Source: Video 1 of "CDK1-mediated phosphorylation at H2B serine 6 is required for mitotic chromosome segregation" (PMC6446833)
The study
The authors examine a phosphate mark on serine 6 of histone H2B (H2B S6ph) in dividing cells. To probe its role, they microinject antibodies that recognise this mark into living LLC-PK pig kidney cells in prophase and follow the cells by time-lapse imaging.

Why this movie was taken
It is the control for the antibody injections. The LLC-PK cell was injected in prophase with nonspecific rabbit IgG instead of the H2B S6ph antibody. The movie is a single grey panel that appears to be phase contrast, with no fluorescent marker visible in the frames supplied; the 100x oil objective was used at 37 °C. Images were collected every 170 ms during the microinjection and at 1 min intervals afterwards, so playback speed is not uniform in real time. The printed clock reads hours:minutes:seconds; the first frame has no clock and the last reads 00:48:03. No scale bar is visible in the first or last frame.

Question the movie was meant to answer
What happens to the chromosomes and to the cell, and when, after a prophase cell is injected with nonspecific control antibody?

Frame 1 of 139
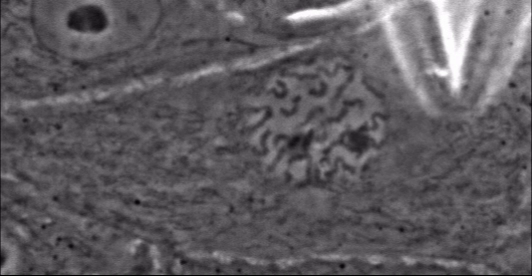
This LLC-PK kidney epithelial cell is in prophase: its replicated chromosomes have condensed into separate, winding threads, dark in phase contrast because packed chromatin is dense. The threads still fill a rounded nuclear territory that excludes cytoplasmic granules, and two dark bodies among them are probably nucleoli not yet fully disassembled. The nuclear envelope is therefore probably intact or only starting to fail, although no continuous rim is clear. The neighbouring interphase cell shows the contrast, with a smooth envelope around one compact nucleolus and no resolvable chromosomes.

In a normal mitosis, Cdk1–cyclin B drives condensation and envelope breakdown, and spindle microtubules then capture kinetochores and align the chromosomes. The spindle checkpoint holds back the anaphase-promoting complex until the kinetochores are attached. Cohesin is then cleaved, sister chromatids separate and the cell divides.

The injection needle is poised beside the nucleus, and no effect of delivery is visible yet. IgG is too large to diffuse through nuclear pores, so antibody placed in the cytoplasm would reach chromatin mainly after envelope breakdown. Because this IgG has no specific mitotic target, the cell tests whether puncture, added volume and foreign antibody alone disturb chromosome alignment, segregation or their timing.

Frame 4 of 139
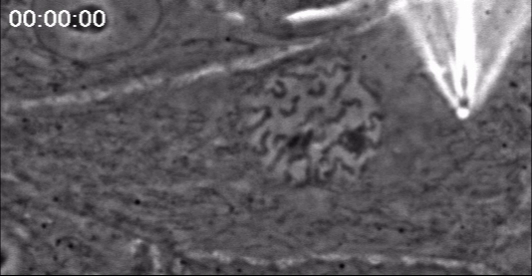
The prophase cell is only beginning to feel the needle, and its mitotic state has not changed. The tip has come down into the plane of the cell, in the cytoplasmic region beside the nucleus, and a bright spot now sits at its end. The plasma membrane there is probably being dimpled or just pierced, though phase contrast cannot separate contact from entry, and no outflow of antibody solution is visible.

The chromosome threads and both presumed nucleoli keep their arrangement. Only the side of the nucleus facing the needle seems to shift very slightly away from it, while the far side stays put. If real, this is probably a passive push passed through the viscoelastic cytoplasm to a still-coherent nucleus.

At 170 ms per image this interval lasts about half a second, far too short for condensation or envelope breakdown to progress visibly, so this is effectively the cell's pre-injection baseline.

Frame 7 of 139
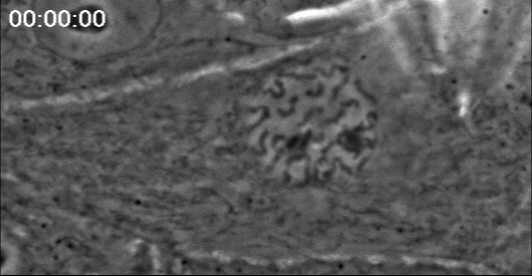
The cell has probably now been punctured and has received its IgG, and it is beginning to recover from the wound. A faint, blurred disturbance spreads just beyond the needle tip, then the needle lifts out of focus, leaving a small bright mark in the cytoplasm where it had been. That mark is probably disrupted membrane and cortex or local residue. The amount delivered cannot be judged, because IgG itself gives no contrast.

The whole nucleus is now pushed away from the injection site. The side facing the needle, with its nearby presumed nucleolus, moves at least twice as far as the far side, so the nucleus is both shifted and slightly compressed, while the neighbouring cell stays still. The displacement is greatest just as the needle starts to withdraw. This strengthens the earlier reading of a passive push, now probably from injected fluid, on a deformable nucleus. The chromosome threads keep their arrangement, so the nucleus has not been visibly torn.

The cell neither collapses nor blebs. In other cells, calcium entering through a puncture triggers vesicle exocytosis and resealing within seconds; here, repair itself is not visible.

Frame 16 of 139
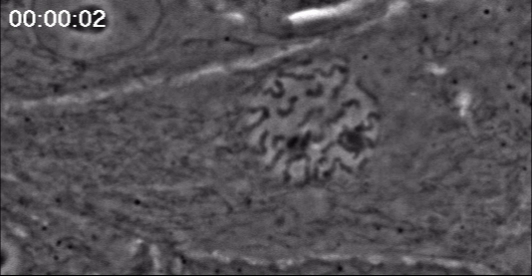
The cell has come through the puncture intact and is mechanically relaxing, still in prophase. With the needle gone, the side of the nucleus that had been pushed inward, along with its presumed nucleolus, eases slightly back toward the injection site while the far side stays put. The shift is small, but its direction suggests partial elastic recoil of the nucleus and surrounding cytoskeleton as local pressure dissipates, supporting the earlier passive-push reading.

The mark at the wound persists but becomes a little dimmer and more diffuse, as expected if disturbed membrane and cortex are settling, though slow focus drift could contribute. No bleb or outflow of cytoplasm appears, so any hole is probably small or already closing.

The chromosome threads and both presumed nucleoli remain in place. Two seconds is too short to judge mitotic progress, but handling has caused no immediate decondensation or nuclear collapse.

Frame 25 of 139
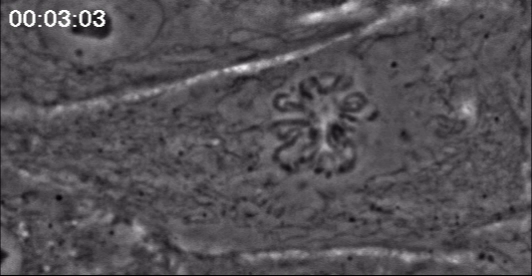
The cell has moved from prophase into prometaphase, so its nuclear envelope has almost certainly broken down. At about one minute the chromosomes were more sharply defined, many lying around the edge of the still-rounded nuclear territory, and both dark bodies persisted. Breakdown probably falls in the next minute: by two minutes the chromosomes have abruptly drawn inward, their spread shrinking by roughly an eighth, into a rosette of loops and arms radiating from a clearer centre. One dark body has gone by then and the other lingers as a paler smudge that is no longer recognisable at three minutes, which supports calling them nucleoli. The rosette then barely tightens further.

Two processes could pull the chromosomes in so fast. In human cells, actomyosin on remnants of the nuclear envelope contracts soon after breakdown and gathers the chromosomes largely without microtubules (PMC6634967). Alternatively, dynein and kinetochore–microtubule contacts draw centromeres toward a nascent spindle in the clear centre while chromokinesins push arms outward. Neither actin, microtubules nor kinetochores are visible here.

IgG can now reach the chromatin. Injection has not blocked mitotic entry or early chromosome gathering, but alignment remains untested.

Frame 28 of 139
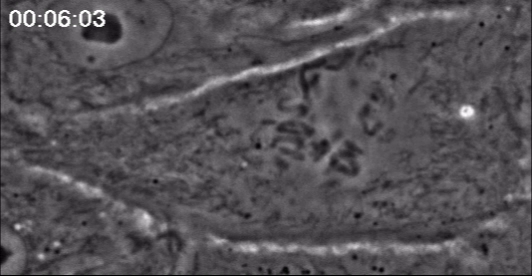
The cell is still in prometaphase, and its spindle is probably enlarging and reorganising the chromosomes rather than aligning them yet. The rosette opens progressively over three minutes. Its clear centre widens first, then the ring breaks into separate groups, and by six minutes some chromosomes reach nearly to the cell margin while others lie across a broad, smooth, granule-poor zone. That zone is probably the spindle, which excludes organelles, although its fibres and poles are not resolved.

Separating poles and growing microtubules could spread the chromosomes this way, with motors at kinetochores and along the arms moving each one differently. Some may still be attached to only one pole, which would explain the uneven scatter. A tilted spindle or chromosomes leaving focus could exaggerate it.

No plate has formed and no sisters have visibly separated. The chromosomes stay condensed and mobile, but alignment has yet to be shown. The mark near the injection site has sharpened into a round body, possibly a vesicle left by wounding.

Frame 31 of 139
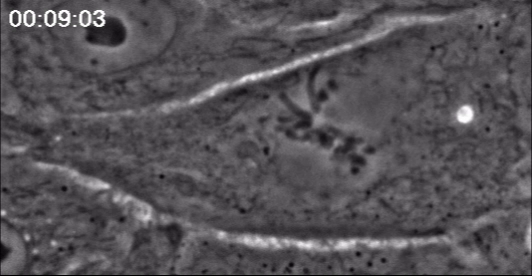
The cell is now congressing its chromosomes, which points to a working bipolar spindle. Over three minutes the scattered chromosomes gather into an oblique band, and smooth, granule-poor zones now flank it on both sides. These are probably the two half-spindles, so the clear zone in the previous note was probably mostly one of them. The outlying chromosomes on the injection side hold their distance for the first minute, then move in and join the band over the next two.

In other mammalian cells, CENP-E carries laggards along microtubules toward the equator, while kinetochore–fibre dynamics and chromokinesin forces on arms center them. Either could act here.

Alignment is incomplete: near the upper cell margin, long arms still splay away from the band and a few chromosomes sit apart, perhaps not yet bioriented. No sisters have separated, consistent with a checkpoint still on. Puncture and nonspecific IgG have therefore not prevented congression.

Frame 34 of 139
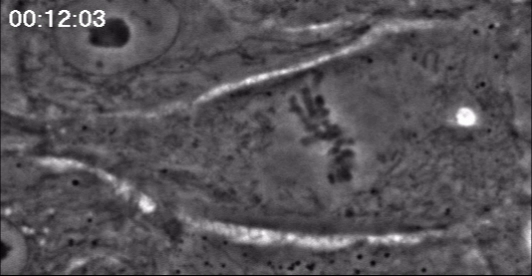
The cell is still in late prometaphase, tightening its chromosomes toward a metaphase plate while the spindle apparently turns. Minute by minute, the oblique band swings steeper, until it lies more nearly across the cell's long axis. The smooth zones stay on opposite sides of it, so the presumed spindle axis is coming closer to the cell's length. In other cells, cortical dynein anchored by LGN–NuMA pulls on astral microtubules to orient the spindle this way. Here, chromosomes shifting within the band could account for part of the apparent turn.

The end of the band deeper in the cell packs into a compact cluster. Near the upper margin, the separate chromosomes and splayed arms are drawn closer to the band, but that end remains loose and fan-like, so some chromosomes are probably still adjusting their attachments.

No sisters have separated, consistent with the checkpoint remaining on. Twelve minutes in, alignment is progressing despite puncture and nonspecific IgG.

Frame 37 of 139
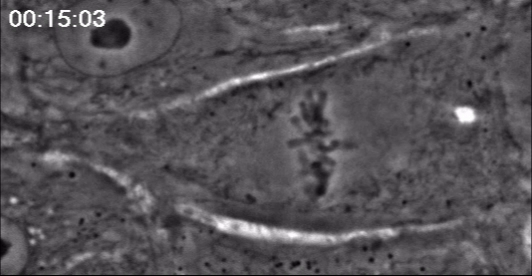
The cell has nearly finished turning its spindle and is settling its chromosomes into a metaphase-like plate, though alignment is still imperfect. Over three minutes the band swings steadily until it lies almost square across the cell's long axis. Its two ends move in opposite directions, and the flanking smooth zones come to face each other more nearly along the cell's length. This favours true spindle rotation over chromosomes merely shuffling within the band. The upper end also draws away from the cell margin, so the plate becomes better centred, probably through balanced cortical pulling on astral microtubules.

The plate is still loose. The upper arms stay fanned, and near the middle one arm projects toward each presumed pole, the second becoming clear only in the last minute or so. These could be long arms of chromosomes whose centromeres are already aligned, or chromosomes still oscillating; kinetochores are not resolved. No sister sets have parted, so anaphase has not begun.

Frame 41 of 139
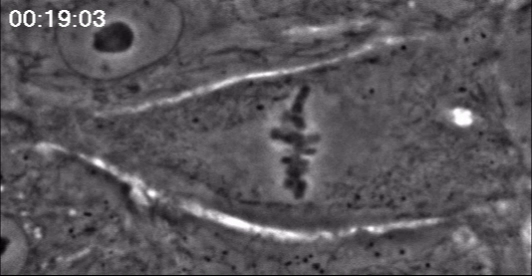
The cell has reached metaphase or is very close to it: nearly all its chromosomes now lie in a narrow plate across the cell's long axis. The main step comes between 16 and 17 minutes, when the loose fan of arms at the upper end gives way to one compact rod that persists afterwards, although a small focus change may sharpen it. Balanced pulling by kinetochore fibers from both poles, with chromokinesins acting on the arms, probably tightens the plate.

Near the middle, the arm toward the injection side draws closer to the plate, while the opposite one still projects. Because these projections persist without heading for a pole, they are more likely long arms of aligned chromosomes than misattached laggards.

The whole plate drifts slightly toward the narrower end of the cell, probably as cortical forces reposition the spindle. No sisters have parted, so the checkpoint may still be on or only just being satisfied. The IgG-injected cell has achieved near-complete alignment by about 19 minutes.

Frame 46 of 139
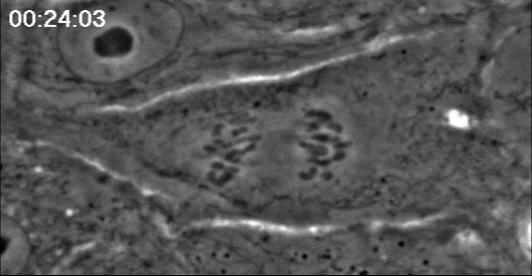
The cell has satisfied its spindle checkpoint and entered anaphase, with cohesin presumably cleaved by separase after APC/C activation. The plate holds until 21 minutes, still drifting slightly toward the cell's narrower end. By 22 minutes it has loosened along its whole length into finer, paired-looking strands, so sister chromatids are parting nearly synchronously. By 23 minutes two sets are distinguishable, and by 24 a wide, chromosome-free midzone lies between them. Several arms trail toward that midzone, as expected when kinetochores lead.

Shortening kinetochore fibers (anaphase A) and sliding of midzone microtubules with cortical pulling (anaphase B) could both contribute, but the poles are not resolved, so their shares cannot be separated.

No bridge or lagging chromatid is visible between the sets, which supports reading the earlier projections as long arms of aligned chromosomes. No furrow has formed yet. After puncture and nonspecific IgG, this cell starts segregation about 21–22 minutes into the movie.

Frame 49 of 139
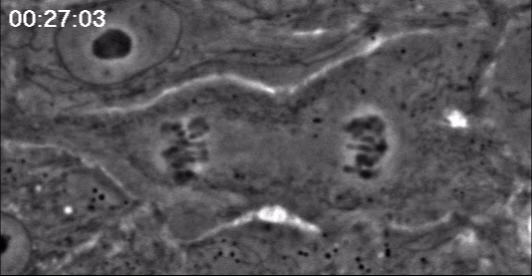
The cell is in late anaphase and has begun cytokinesis. Both chromatid sets move outward by similar amounts, roughly doubling their separation in three minutes, with the fastest step in the first minute. The smooth interzone between them lengthens, which points to a large contribution from anaphase B, probably antiparallel microtubule sliding by kinesins plus cortical pulling on the poles. The sets also become more compact, especially the one nearer the injection site, while their arms still trail inward. No bridge or lagging chromatid appears.

The cortex already bends inward on both margins by about 25 minutes, and by 27 minutes a distinct furrow indents them almost exactly midway between the sets. In other animal cells, centralspindlin and Ect2 at the midzone activate RhoA, which assembles a contractile actomyosin ring there. The brighter lower margin probably reflects a steepening cell edge. Ingression begins about 3–4 minutes after sister separation, while the sets are still moving apart, so IgG injection has not blocked the link between chromosome segregation and furrowing.

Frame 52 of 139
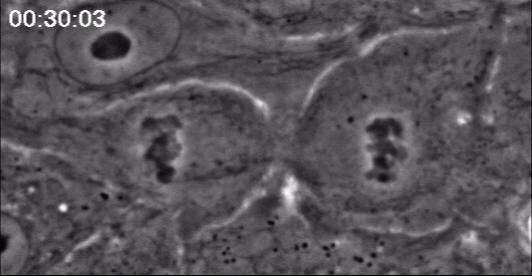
The cell is driving cytokinesis quickly while its chromosomes approach telophase. The furrow deepens from both margins throughout, narrowing the neck by about a fifth in the first minute and most steeply between 28 and 29 minutes. By 30 minutes only a narrow neck of cytoplasm joins two rounded daughter halves. A RhoA-driven actomyosin ring, with myosin II constricting it, is the likely engine, though phase contrast does not show it. The smooth interzone tapers toward the neck, with dark, granular streaks converging there, as expected if the ring is squeezing midzone microtubules into a bundle.

The chromatid sets keep moving apart, by about a quarter more, but by a smaller step each minute, so spindle elongation is slowing. Their trailing arms draw in and individual chromatids merge into denser, lumpy masses. In other cells, chromosome compaction and clustering help a single nucleus form in each daughter, but no nuclear envelope is visible yet.

No chromatin lies in the neck, so the furrow closes on a cleared path. IgG injection has not stalled ingression, although abscission remains untested.

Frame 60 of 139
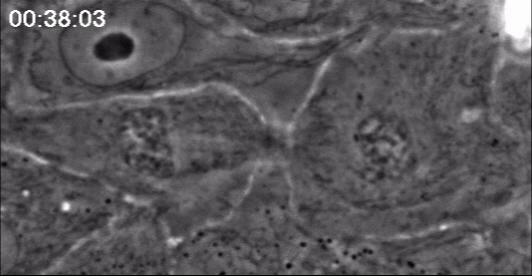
The cell has moved through telophase: both daughters are decondensing their chromosomes and probably rebuilding nuclei. The masses are still dense at 31 minutes. By 33 minutes the broader daughter's set is already loosening into fine strands, and the narrower daughter's follows by 34. By 37–38 minutes both are wider, paler networks; the broader daughter's has rounded up, while the narrower daughter's keeps a flat face toward the bridge. Falling Cdk1 activity and phosphatases such as PP1 and PP2A probably release condensin-driven compaction, while envelope reassembly and nuclear import drive swelling. The smoother outlines fit this, but no continuous rim or obvious nucleolus is visible yet.

Furrow closure slows to a thin bridge by about 33–34 minutes. Dark material persists there, with streaks converging on it in the narrower daughter, probably compacted midzone microtubules forming a midbody. The nuclei barely separate further, so spindle elongation is essentially over. The daughters' margins flatten as they respread.

The bridge has not visibly severed, so abscission is unproven. Control IgG has permitted mitotic exit in both daughters.

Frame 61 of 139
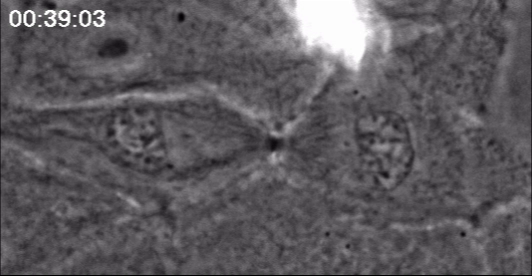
Both daughters are in late telophase and are rebuilding interphase nuclei, and the broader daughter now gives the first direct sign of a nuclear envelope. A thin, dark, curved rim bounds much of its nucleus, especially on the side away from the bridge, with a network of partly decondensed chromatin inside. In other mammalian cells, ER-derived membranes spread over chromatin, and BAF and ESCRT-III help make one sealed nucleus. The narrower daughter's chromatin is also rounded, but its rim is less certain.

The bridge contains a compact, dark body with fine streaks fanning into both daughters. This strengthens the midbody reading: the streaks are probably microtubule bundles, and the dense core is probably packed antiparallel overlap.

The focal plane changed sharply, so rim and midbody may simply have come into focus rather than formed within this minute. The daughters still appear connected, and neither has a clear nucleolus. Control IgG has therefore not visibly prevented nuclear reassembly.

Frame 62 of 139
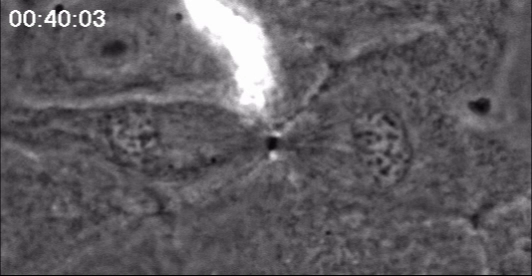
Both daughters remain in late telophase, probably still joined at the midbody while their nuclei reorganise. The bridge's dense core now looks darker and more sharply bounded, with fine streaks still fanning into both daughters. This fits a mature midbody, where PRC1 and kinesins such as KIF4A and centralspindlin are known to hold antiparallel microtubules in a tight overlap, though sharper focus may explain much of the change. Out-of-focus material hides part of the narrower daughter's margin beside the bridge, but no break is visible. In other mammalian cells, ESCRT-III severs the bridge beside this core, often an hour or more after furrowing, so a connection at 40 minutes is not a delay.

The broader daughter's chromatin appears as finer, more separate clumps, probably reflecting continued decondensation. Its rim persists on the side away from the bridge but is fainter, which is more likely focus than envelope loss. The nuclei hold their positions, and neither has a clear nucleolus.

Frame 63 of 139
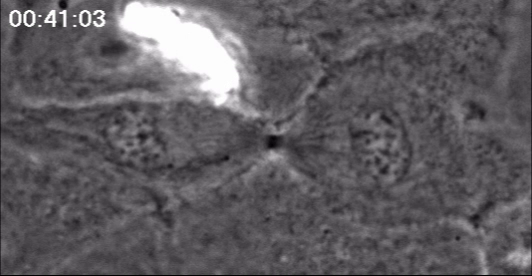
Both daughters are still in late telophase, joined at the midbody and continuing to remodel their nuclei. As the out-of-focus material moves aside, the narrower daughter's margin beside the bridge comes into view and runs unbroken to the dense core, removing the previous note's uncertainty. The core keeps its place and fine streaks reach it from both sides, so its microtubule bundles have probably not been dismantled. In other cells, spastin and ESCRT-III complete that step at abscission.

The narrower daughter's chromatin now forms a rounder field of small, separate clumps, much like its sister's, which suggests the two nuclei are decondensing at a similar pace, although slight refocusing may help. Neither shows a clear nucleolus.

In the narrower daughter, one dark granule near the lower margin apparently shifts toward the bridge while a neighbouring one stays put. If it is the same granule, this selective motion suggests transport, possibly by kinesin toward microtubule plus ends at the midbody.

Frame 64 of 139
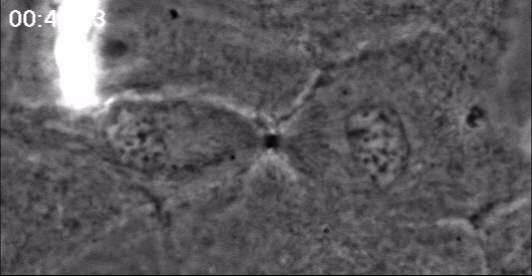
Both daughters are still in late telophase, joined at the midbody, and the broader daughter's nucleus now looks more completely enclosed. Its thin, dark rim extends beyond the side away from the bridge and curves around part of the bridge-facing side. This strengthens the nuclear-envelope reading, although slightly better focus could contribute. Inside, the chromatin remains clumped, and one elongated dark body lies against the bridge-facing rim. It could be a nascent nucleolus, as rDNA transcription resumes, or simply peripheral heterochromatin.

The narrower daughter's clumps are paler and less distinct around one persistent dark spot, consistent with continued decondensation, but its rim remains unclear.

The midbody core holds its place and the bridge is unbroken. The streaks are fainter in the narrower daughter than in the broader one, which could mean its microtubule bundles are thinning, though focus is an equally good explanation. The granule there edges only slightly farther toward the bridge, too little to strengthen the case for directed transport.

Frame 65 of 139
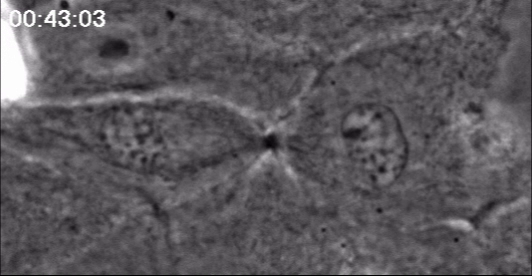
Both daughters remain in late telophase, joined at the midbody, and the broader daughter's nucleus is now convincingly enclosed. Its thin rim can be followed around most of the nucleus, with paler nucleoplasm between discrete chromatin clumps, as expected once a sealed envelope supports nuclear import and swelling. The body near the bridge-facing rim is larger, darker and more solid than a minute ago and than the other clumps, which favours a nascent nucleolus, although a heterochromatin block remains possible. The midbody core is equally dark and crisp in both minutes, so refocusing alone is unlikely to explain this growth.

The narrower daughter's clumps now lie around paler patches, several near the nuclear edge, perhaps chromatin held against a re-forming envelope. Its earlier dark spot no longer stands out, so it was probably just another clump. Its rim is still only partial at best.

The midbody core holds its place and streaks still reach it from both sides, giving no support for bundle thinning. The granule near it hardly moves, so directed transport remains unproven, as does abscission.

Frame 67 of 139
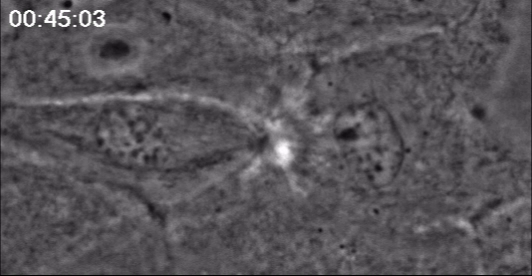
Both daughters continue late telophase nuclear rebuilding, but whether they are still joined at the midbody can no longer be read. At 44 minutes the core is intact and streaks still reach it. By 45 minutes bright, irregular material covers the broader daughter's side of the bridge, and the core looks paler and shifted toward the narrower daughter. A bright patch lay beyond the broader daughter's nucleus a minute earlier, so this is probably loose out-of-focus material passing over the cells. Blebbing or ruffling beside the bridge could look similar, so the change is not evidence of abscission.

The broader daughter's rim persists, and the body near its bridge-facing side grows darker and more compact over both minutes while other clumps remain small, which favours a nascent nucleolus rebuilding around active rDNA. The narrower daughter still has discrete clumps without a complete rim. The broader daughter's nucleus shifts slightly toward the bridge, while the narrower daughter's nucleus and the upper neighbour's nucleolus hardly move, perhaps as the broader daughter respreads.

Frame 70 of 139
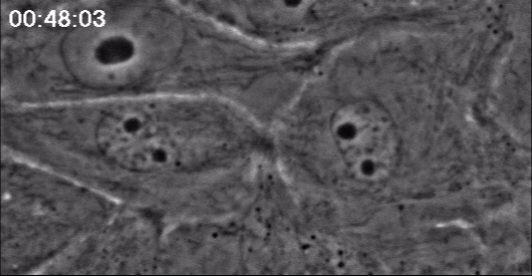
Both daughters have reached an early G1-like state, each with an enclosed nucleus and two round, dense nucleoli. The narrower daughter's rim, uncertain until now, can be traced around much of its nucleus. The broader daughter's upper nucleolus occupies the site of the body beside its bridge-facing rim, which had already rounded into a dense sphere by 46 minutes, settling that earlier question in favour of a nascent nucleolus. Resumed RNA polymerase I transcription and gathering of prenucleolar material at rDNA probably built these bodies. Two per daughter matches the two presumed nucleoli in prophase.

The other three nucleoli appear abruptly between 46 and 47 minutes and then hold steady, but an interphase neighbour's nucleolus and envelope sharpen simultaneously, so refocusing probably reveals bodies that formed more gradually. The focal plane has returned close to that of 38 minutes, when neither daughter showed a nucleolus or a continuous rim. The comparison therefore places nucleolar rebuilding between 38 and 47 minutes.

At 46 minutes the midbody core was visible again, confirming that passing material had obscured it. By 48 minutes only a dark smudge remains at the junction, much as at 38 minutes in this plane, so its fading is probably focus and abscission is still unproven. Puncture and nonspecific IgG have therefore permitted alignment, segregation, furrowing and nuclear rebuilding within 48 minutes.

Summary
This LLC-PK cell completes chromosome segregation and forms two nuclei after puncture and IgG delivery. In prophase, condensed chromosomes fill a rounded nuclear territory, which the injection shifts and compresses without visibly tearing. Between 1 and 2 min the chromosomes abruptly draw inward into a rosette, and by 3 min the presumed nucleoli are gone, so the envelope has probably broken down in that interval. The chromosomes scatter by 6 min, then congress into an oblique band by 9 min, and the presumed spindle turns toward the cell's long axis by 15 min. Near-complete alignment is reached by about 19 min.

Sisters begin parting at 21–22 min, implying checkpoint release and cohesin cleavage, and two sets are well separated by 24 min. A furrow, presumably actomyosin-driven and positioned by the midzone, starts by about 25 min, closes fastest at 28–29 min and leaves a thin bridge by 33–34 min. Chromatin loosens from about 33 min, and a nuclear rim is recognisable in the broader daughter by 39 min. A nascent nucleolus grows there from about 42 min, and by 47–48 min both daughters have enclosed nuclei with two nucleoli each. Final abscission is not shown.

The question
After nonspecific IgG injection, the chromosomes align, separate without a visible bridge or laggard, and decondense into two nuclei, while the cell furrows into two daughters. The movie answers this clearly for one cell: prophase (frame 1), rosette (24–25), scattered prometaphase (28), alignment (41), anaphase (46), furrowing (47–52), midbody (61–63) and nuclei with nucleoli (70). In the paper's companion movie of a cell injected with anti-H2B S6ph, sets still joined by dark strands are caught by the closing furrow, an outcome absent here.

It is partial on other points. Envelope breakdown is bracketed to about a minute but not seen directly, reassembly times are unresolved, focus changes obscure when most rims and nucleoli formed, and abscission is unproven. Delivered IgG is invisible, so dose is unknown. Without an uninjected cell, subtle delay cannot be excluded, and this movie alone says nothing about H2B S6ph.

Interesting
1. The metaphase band turns across the cell's long axis between about 9 and 15 min. This suggests cortical dynein steering the spindle along cell shape. I am fairly confident of rotation, but not of its cause. Imaging labelled tubulin and centrosomes during LGN or NuMA depletion, or in cells on patterned substrates, would test it.

2. The chromosomes collapse into a rosette within about a minute, then stop tightening. In human cells actomyosin on envelope remnants gathers chromosomes largely without microtubules (PMC6634967), so contraction may act here before spindle capture. The collapse is clear, its cause a guess. Comparing myosin II inhibition with nocodazole while imaging labelled actin and chromosomes would separate the two.

3. Each daughter ends with two prominent nucleoli, matching the two presumed prophase bodies. The same active rDNA loci may rebuild nucleoli after each division. The count in view is clear, but inheritance of number is doubtful: in human cells individual loci keep their competence through mitosis, yet daughters often receive unequal numbers of competent loci and nucleolar number is reportedly not inherited (PMC2475583). Following UBF and fibrillarin through successive divisions in this line would test it.

